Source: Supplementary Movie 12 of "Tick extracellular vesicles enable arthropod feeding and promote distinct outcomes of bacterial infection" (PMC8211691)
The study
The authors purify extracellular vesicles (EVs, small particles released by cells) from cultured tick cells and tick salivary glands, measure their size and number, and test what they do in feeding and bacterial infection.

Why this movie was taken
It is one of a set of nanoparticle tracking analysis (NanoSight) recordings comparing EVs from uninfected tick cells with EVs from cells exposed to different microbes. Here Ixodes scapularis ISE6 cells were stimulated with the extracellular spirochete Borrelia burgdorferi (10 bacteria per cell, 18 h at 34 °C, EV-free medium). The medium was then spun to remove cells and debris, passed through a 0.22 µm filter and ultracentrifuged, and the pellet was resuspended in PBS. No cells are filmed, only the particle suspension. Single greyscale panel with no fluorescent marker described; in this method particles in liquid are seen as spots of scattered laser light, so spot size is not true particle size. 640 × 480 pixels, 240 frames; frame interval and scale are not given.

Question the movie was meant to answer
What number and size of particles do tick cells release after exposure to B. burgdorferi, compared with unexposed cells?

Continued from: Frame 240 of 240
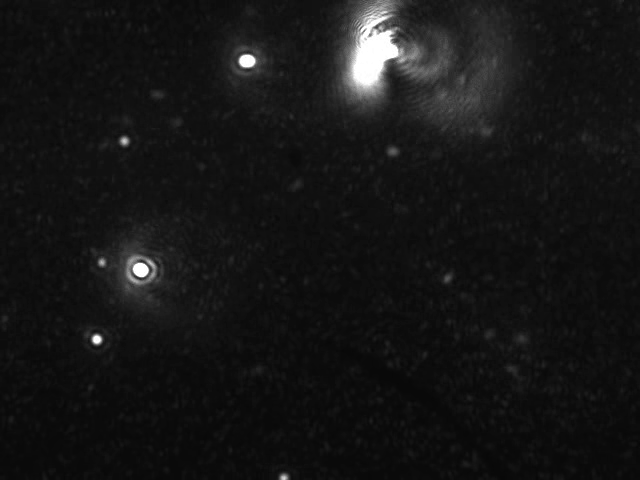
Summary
Tick ISE6 cells released these particles before filming; cell-free, they can only drift, diffuse and meet. In animal cells generally, such vesicles arise from multivesicular endosomes or bud from the plasma membrane, carrying proteins, lipids and RNA. Times are frame numbers because the interval is unknown.

At frame 1 roughly two dozen particles are distinguishable, from faint to intense. Bulk flow carries them throughout, with individual Brownian steps on top: bright particles cross nearly 30% of the field in frames 86–115, and about 28% in 178–208. By frame 78 the bright set has largely been replaced, by drift and probably movement through the illuminated layer. Three particles come close around frames 115–135; contacting members separate by 154, and another touching pair seen at 172 parts by 178. Particles thin out to a minimum near 212, then an exceptionally strong scatterer appears before 235 and dominates frame 240. No fusion or lysis is established.

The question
The movie answers this only in small part. It shows that the preparation from Borrelia-exposed cultures contains many mobile particles with widely varying scatter (frames 1, 78 and 240). It gives no number released per cell, because sampled volume, dilution and cell number are not given. It gives no diameters either: drift can be subtracted, leaving random steps equal along and across the flow, but converting them needs the frame interval and scale. Overlaps and fading (147, 172) would also disturb tracking.

Supplementary Movie 10 of unexposed ISE6 cells, filmed with similar drift and the same fixed dark line, is a useful comparison. Counted identically, about 22 clearly visible particles per frame appear here (5–37), against about 35 there (23–51) and about 100 for Anaplasma-infected cells (Movie 11). So nothing here suggests an increase after *B. burgdorferi*, but a decrease is not shown: the flow brings only about three fresh fields, dilutions are unknown, and other uninfected ISE6 recordings (Movies 2 and 13, without drift) gave about 46 and 5. The random steps of trackable particles match those of Movie 10 within error, so no large size shift is evident among the brighter ones if both share scale and frame rate; small, dim vesicles escape this test. Scatter alone does not prove that these particles are tick vesicles.

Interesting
First, repeated contacts end in separation (135–154, 172–178). The vesicles may resist sticking, perhaps through surface charge or glycans, but some contacts are probably overlaps in depth. Confidence is low to moderate. Measure zeta potential and follow dual-labelled vesicles in three dimensions, with and without surface-protein or glycan removal.

Second, a few scatterers far outshine the rest (172, 235–240). They could be large vesicles or clumps formed after filtration; laser position, and diffraction at a fixed dark feature at 240, complicate this. The unexposed Movie 10 also contains very intense scatterers, so they need not reflect Borrelia. Confidence in clumping is low. Compare cryo-EM and size-exclusion chromatography with ultracentrifugation.

Third, the wide range of scatter suggests a mixed population, possibly including Borrelia membrane blebs small enough to pass the filter; purified ones measured 11–108 nm and carried OspA (PMC8878412). Unexposed cells also show a wide range, so bleb presence is a guess. Immunogold for OspA and tick EV markers, with bacteria-only and medium-only controls, would test it.

